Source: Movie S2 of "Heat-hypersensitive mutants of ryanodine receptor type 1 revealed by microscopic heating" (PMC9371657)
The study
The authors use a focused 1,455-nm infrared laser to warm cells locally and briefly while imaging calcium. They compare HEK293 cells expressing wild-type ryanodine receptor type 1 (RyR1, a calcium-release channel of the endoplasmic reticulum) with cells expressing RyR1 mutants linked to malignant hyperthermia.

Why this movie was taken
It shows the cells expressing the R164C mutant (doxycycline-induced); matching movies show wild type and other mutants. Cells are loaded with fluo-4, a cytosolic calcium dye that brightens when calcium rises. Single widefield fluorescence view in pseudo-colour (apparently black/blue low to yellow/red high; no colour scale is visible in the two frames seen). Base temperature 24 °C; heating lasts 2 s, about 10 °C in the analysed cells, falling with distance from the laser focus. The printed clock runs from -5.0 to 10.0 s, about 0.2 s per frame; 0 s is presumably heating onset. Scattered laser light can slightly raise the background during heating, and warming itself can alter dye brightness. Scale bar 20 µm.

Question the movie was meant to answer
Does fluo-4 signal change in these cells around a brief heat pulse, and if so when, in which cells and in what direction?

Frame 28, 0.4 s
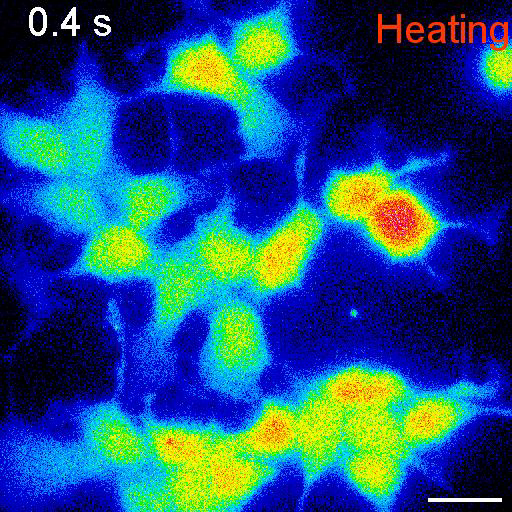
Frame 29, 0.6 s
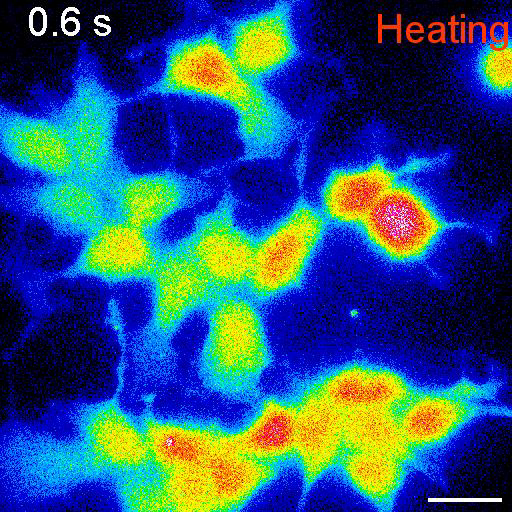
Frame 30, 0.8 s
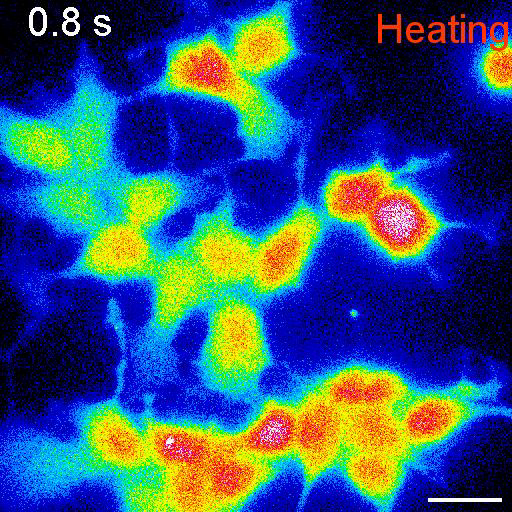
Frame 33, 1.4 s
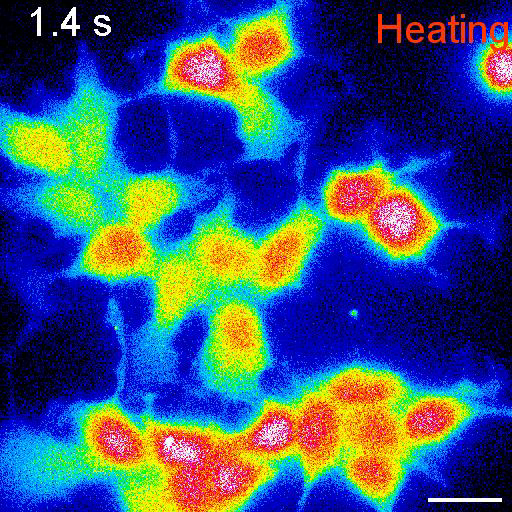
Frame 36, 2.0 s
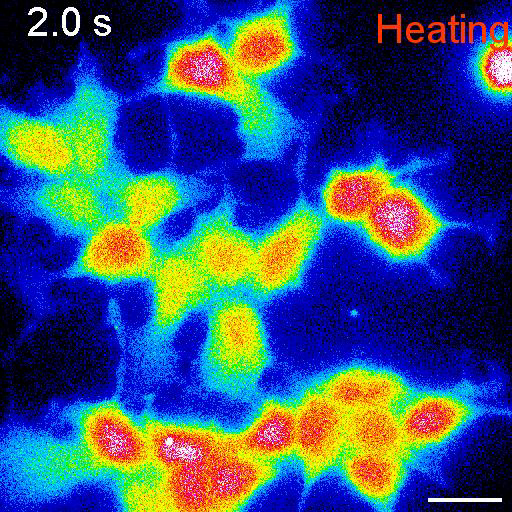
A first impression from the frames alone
Calcium rises in every measurable R164C cell during heating, not on recooling. The fluo-4 baseline is flat for 5 s. Most cells then brighten by 0.4 s and all by 0.6 s, while the heating label is on. Warming dims fluo-4 and the gaps between cells barely brighten, so a real calcium rise is the best reading. Earlier work on HeLa cells described bursts after recooling, so a rise during the warm phase points to a different route. Notes on the matching wild-type movie record no comparable rise. Inference: warming opens mutant RyR1 and released calcium recruits more channels. Other leaks or calcium entry are not excluded.

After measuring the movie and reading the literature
Heat pulse raises calcium in R164C mutant cells
All 25 measured cells carrying the R164C form of a muscle calcium-release channel brightened with a calcium dye within a second of being warmed, which is real but is the stated result of the source paper.

The first reader saw calcium rise in every measurable R164C cell while the heating label was on. That holds: all 25 measured regions, flat for 5 s, were brighter during heating, with or without background subtraction.

The exact onset is less firm. In raw values 20 of 25 were up by 0.4 s and 25 by 0.6 s. After subtracting the change in the dark gaps, which is larger than the reader implied, it was 7 by 0.4 s, 22 by 0.6 s and 25 by 0.8 s. Colour values are not linear intensity, so neither series is exact. 'Not on recooling' also needs care. The burst starts and mostly develops in the warm phase, but all 25 regions step up in the first frame after heating and 19 peak there or one frame later. Dimmed dye recovering its brightness is the simplest reading. Later all 25 fall below baseline.

No other genotype filmed behaves this way. Small rises appear in 3 of 19 wild-type regions; none of 8 Q156K or 8 Y523S regions rises during heating, and most dim. This is the best movie-based argument against a dye artefact. The reader's own argument is incomplete: warming quenches fluo-4 but also tightens its calcium binding, which can brighten it.

The movie shows timing and genotype, not mechanism. The paper's drug tests, at 36 °C rather than this movie's 24 °C, show that the R164C burst survives calcium-free medium, is abolished by thapsigargin or ryanodine, and is not significantly reduced by 2-APB. Release from the ER through RyR1 is thus well supported and carried over to 24 °C by inference. At 36 °C wild-type and non-induced cells also burst, so the clean contrast is specific to 24 °C. Recruitment of more channels by released calcium is untested, hence 'partly supported'.

None of this is new. The Results describe rapid, large rises upon heating in most R164C cells, citing this movie. Fig. 2C plots the traces, including the second peak and sag. SI Figs. S7 and S8 show responses in 100% of R164C cells for heating of 5 to 13 °C from 24 °C. The contrast with HeLa is drawn explicitly. The nearest other papers opened concern slower heating of worm or mouse muscle.

Verdict: real, well explained, and the stated result of the source paper.

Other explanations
1. Dye artefact as the whole cause (about 3%). For: warming lowers fluo-4 Kd (520 to 190 nM, 22 to 37 °C), which can brighten it, so the reader's 'warming dims fluo-4' is incomplete. Against: wild type does not rise as a group, and Y523S, also leaky, dims in 8/8 ROIs; at 36 °C thapsigargin and ryanodine remove the rise.
2. Scattered laser light as the whole cause (<1%), but it does inflate the first 0.4-0.6 s (20/25 becomes 7/25 up at 0.4 s). Against: 25/25 remain up from 0.8 s after subtraction; the paper's background-subtracted plots keep the rise.
3. Calcium entry as the main source (about 3%). Against: burst persists in calcium-free medium at 36 °C, with altered kinetics. Not tested at 24 °C.
4. IP3-receptor recooling burst, as in HeLa, as the main cause (about 2%). Against: onset is during heating and 2-APB has no significant effect in R164C at 36 °C. As a contributor to the step in 25/25 ROIs at heating end, about 15%.

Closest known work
PMC9371657 (opened): the source. Same movie and finding, with fuller controls; nothing of substance is left as new.
PMC5560802 (opened): heat raises muscle calcium through the worm ryanodine receptor UNC-68, suppressed by blocking it; hours of heat in whole worms, no R164C.
PMC8277899 (opened): R2509C mouse muscle has heat-induced contracture and an RyR1 inhibitor protects; different mutation, slower heating.
PMC4204065 (opened): laser-heated HeLa cells with an ER thermometer; method relative only.
The HeLa and WI-38 recooling papers were not found in the searches; known only as cited by the source.

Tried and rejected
- F/F0 from colours: not attempted; palette spacing unknown and the brightest cells approach white.
- Onset by 0.4 s in most cells: not kept as firm; 20/25 raw but 7/25 after background subtraction.
- Fall below baseline (25/25) as new: rejected, Fig. 2C plots the sag.
- Distance-dependent onset as a cell-to-cell wave: rejected; temperature falls with distance.
- Wild-type ROI 3, which jumps with the Heating label, lies under the text and was excluded; wild-type ROI 1, bright and falling through heating, was excluded from the 19 by a brightness cut, and does not rise.

